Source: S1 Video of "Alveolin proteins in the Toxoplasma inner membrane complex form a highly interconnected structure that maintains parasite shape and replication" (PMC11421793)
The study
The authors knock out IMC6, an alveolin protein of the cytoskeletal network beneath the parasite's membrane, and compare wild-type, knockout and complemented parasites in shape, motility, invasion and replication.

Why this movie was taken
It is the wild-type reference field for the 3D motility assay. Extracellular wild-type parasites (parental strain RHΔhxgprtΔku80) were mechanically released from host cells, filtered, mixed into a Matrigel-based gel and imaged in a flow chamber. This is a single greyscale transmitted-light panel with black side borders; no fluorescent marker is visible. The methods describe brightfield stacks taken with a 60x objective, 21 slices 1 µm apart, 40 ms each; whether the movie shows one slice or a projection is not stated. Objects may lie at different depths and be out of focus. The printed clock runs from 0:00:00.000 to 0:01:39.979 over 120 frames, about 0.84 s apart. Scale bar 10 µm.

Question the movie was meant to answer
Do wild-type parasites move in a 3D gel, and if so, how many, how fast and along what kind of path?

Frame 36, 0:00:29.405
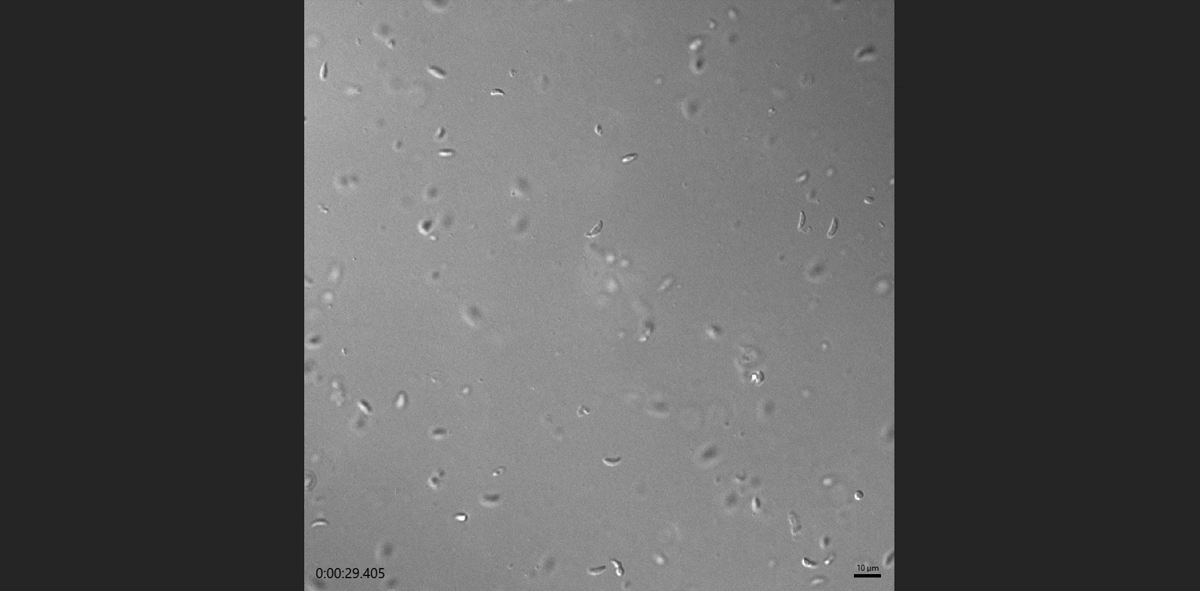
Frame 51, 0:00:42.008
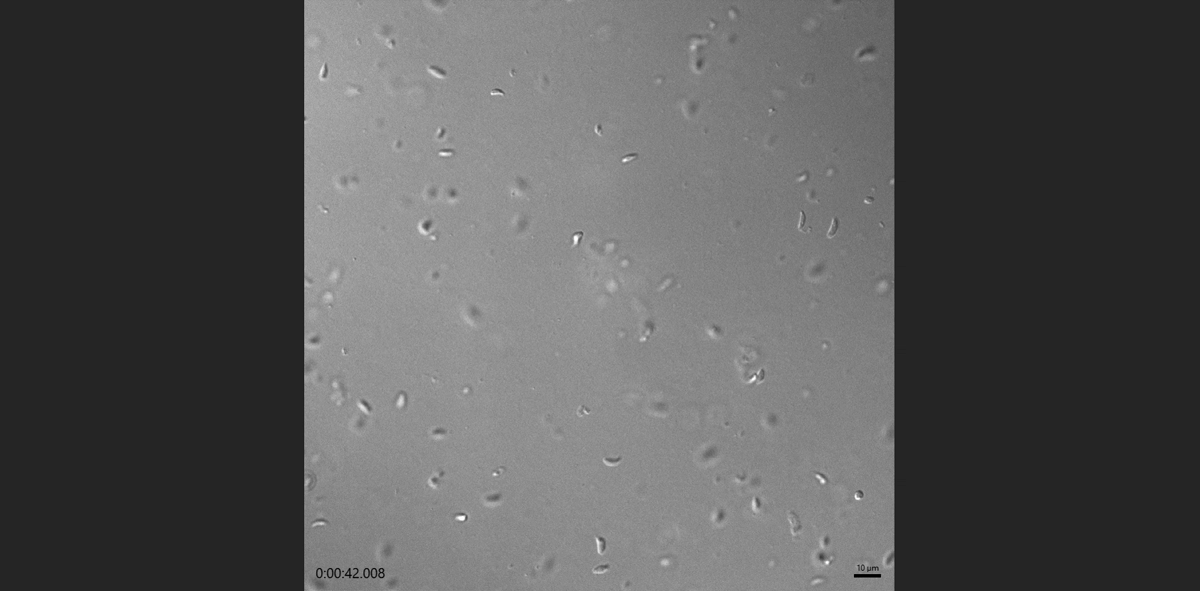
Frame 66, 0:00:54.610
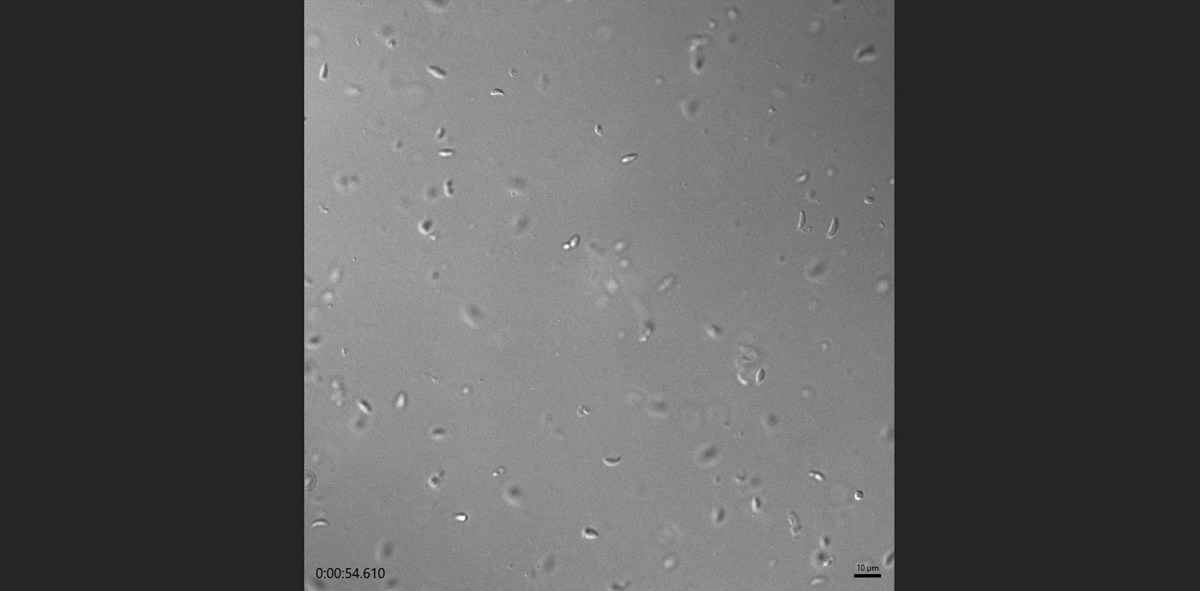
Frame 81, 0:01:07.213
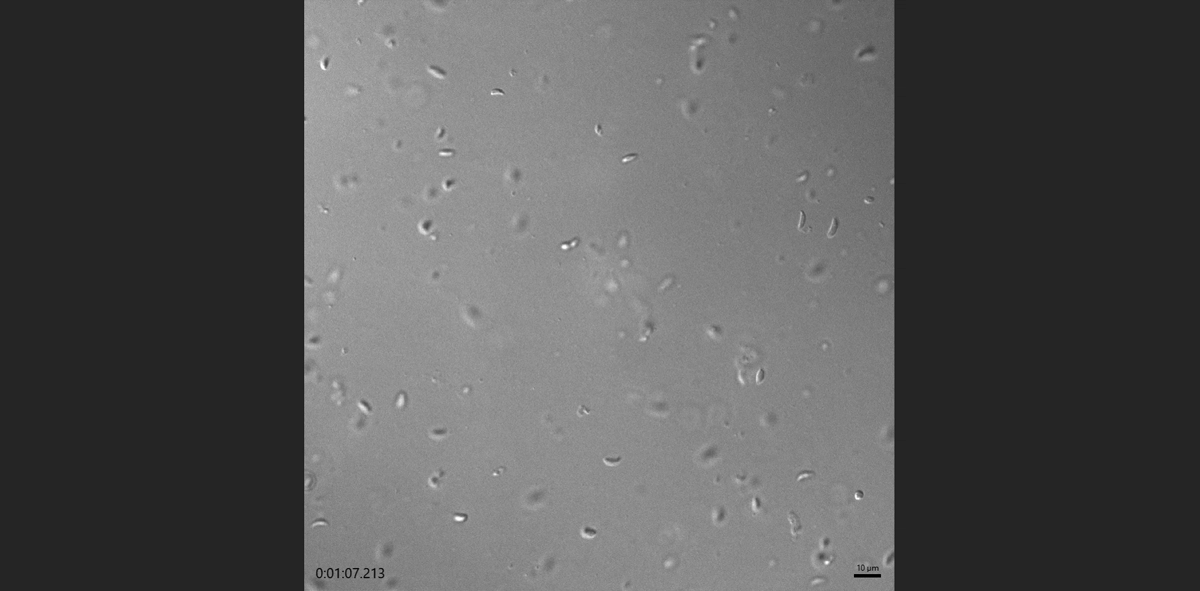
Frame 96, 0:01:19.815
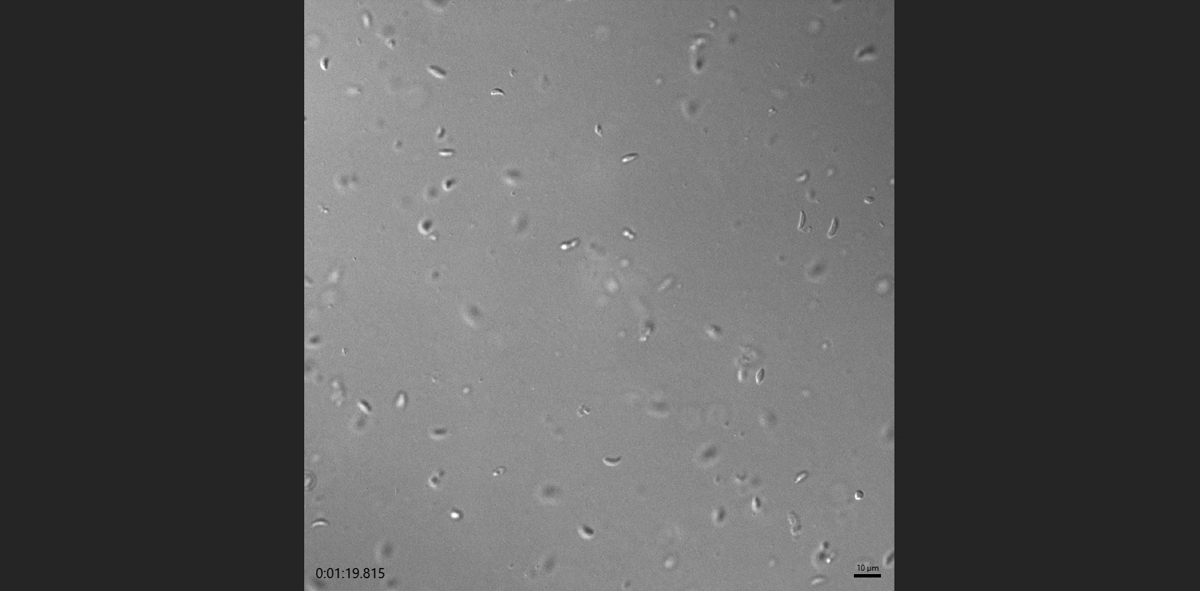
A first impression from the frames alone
The two-lobed profile may be a real waist, with the body passing through a fixed ring of attachment. Seen: around frames 36-41 the leading part of the central cell goes from a small lobe to a larger one, while the dark waist appears to stay at nearly the same place in the gel. The same seems to happen at frames 62-69, where a small leading lobe enlarges. The cell then stalls and keeps a clear waist between two bright lobes for about 40 s. The notes read two-lobed profiles as a curved body rolling or tilting. Known: published 3D work on Toxoplasma describes a circular zone of attachment through which the body moves, sometimes with a constriction. Inference: some of these profiles could be that constriction in unlabelled wild-type cells. This matters for an IMC6 study, because the alveolin network should set how easily the body narrows. Tilt of a crescent in transmitted light can also give two bright lobes, so confidence is modest.

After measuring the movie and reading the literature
Gliding parasite shows a notch that stays behind
In one normal Toxoplasma parasite gliding through gel, a notch in the outline did not move forward with the body during one of two episodes, which fits a squeezing ring already published for such parasites, although true narrowing could not be measured here.

The question was whether the central wild-type parasite has a real waist fixed in the gel. Two tests could not be met: width at the waist could not be measured reliably (a valley in 1 of 9 frames), and 3D shape needs the unsupplied image stack. What could be tested is whether the notch travels with the body. S2 Video is a close-up of the same cell, useful for measurement but not an independent repeat.

Before moving, the cell is a smooth crescent. At frames 31-33 a thin tip pushes out; by frames 36-42 a sharp notch divides a growing front lobe from a shrinking rear lobe, in focus. Apart from one mis-detected frame, the notch stayed within a patch about 1 um across while the body centre advanced about 3 um, with negligible drift. It did not advance with the body, so the reader's own refuting condition is not met. But it slid backward by 0.8-1.0 um, an earlier step lay about 3 um away, and it sits mainly on the concave side, so bending contributes and could be the whole cause.

The other two wild-type profiles are weaker. In frames 62-71 the dip moved 0.2-0.3 um and the front lobe 0.7-0.9 um, but the rear edge moved only 0.3-0.5 um and the cell was out of focus. In the following 40 s stall nothing moves. The second parasite's lobes merge into a rod, as tilt would give. The count is thus one clear, one suggestive and one undecided of three.

In other strains, one complemented cell shows a gap that stays put by eye. One knockout cell had one supportive and one inconsistent passage of two.

The source paper does not describe a constriction in its motility text or Fig 3. It is already known: Stadler et al. 2022 showed in unlabelled wild-type parasites in Matrigel that a constriction forms at the front and stays stationary as the parasite moves through, in 99 of 99 parasites, for 1.6-56.2 s, with stalls and sometimes two at once, and linked it to inward force on the matrix. The first episode and the stall of about 40 s fit that description.

So the reader's interpretation is plausible for the first episode, mainly because of that published work, and undecided for the rest. For wild-type cells nothing is new. Attachment, ring and force are inferred, not seen. Whether parasites without IMC6 constrict normally stays open; one cell cannot answer it.

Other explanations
1. Curvature, rolling and focus alone give two lobes. For: late profiles are bright, defocused and change with depth; the second parasite's lobes merge into one rod. Against for frames 36-42: in focus, sharp outline, notch does not follow the body. About 10% for the first episode, 45-55% for the later ones.
2. The body bends round a fixed place in its helical path without narrowing. For: notch one-sided, convex side smooth, no reliable width minimum. Against: thin tip and small-to-large front lobe; narrowing from 2.6 to 1.4 um was measured in print. About 15% as the sole cause for frames 36-42; not excluded by my measurements.
3. Body-fixed waist (dividing or conjoined cell). Against: smooth crescent in frames 1-22; notch position along the body changes. Under 2%.
4. Drift or frame artefact. Against: drift at most 0.45 px. Under 1%.

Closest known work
PMC9839348 (Stadler et al., eLife 2022; passages opened). Same: wild-type tachyzoites in Matrigel, unlabelled brightfield; a constriction forms at the apical end and stays stationary relative to the matrix as the parasite moves through (Fig 1C, Video 3). 99 of 99 wild-type parasites made at least one per body length; 188 constrictions lasted 1.6-56.2 s, long ones due to stalls; width 2.6 to 1.4 um. A second constriction began before the first ended in 14%. Differs: traction maps and MyoA/MIC2 knockouts, no IMC6 mutant found. Left as new for the wild-type finding: nothing.
PMC6893294 (abstract only): constriction at the junction in host-cell invasion.
PMC11934331 (searched): no match for constriction. PMC13175489, Toxoplasma IMC1 (searched): no match for constriction or 3D motility. PMC3906025 (abstract only): 3D corkscrew motility and TgPHIL1.

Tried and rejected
Low-threshold masks with skeleton width: halo and background included. Directional integration of the shaded image: streaks, no usable width. High-threshold masks: split bright and dark sides. Straight-axis width for the wild type: the cell turns too much; valley only at frame 41. Knockout first passage: knee detector jumped between ends at two of three thresholds; reported, not relied on. Waist depth was not compared between strains: too few cells.

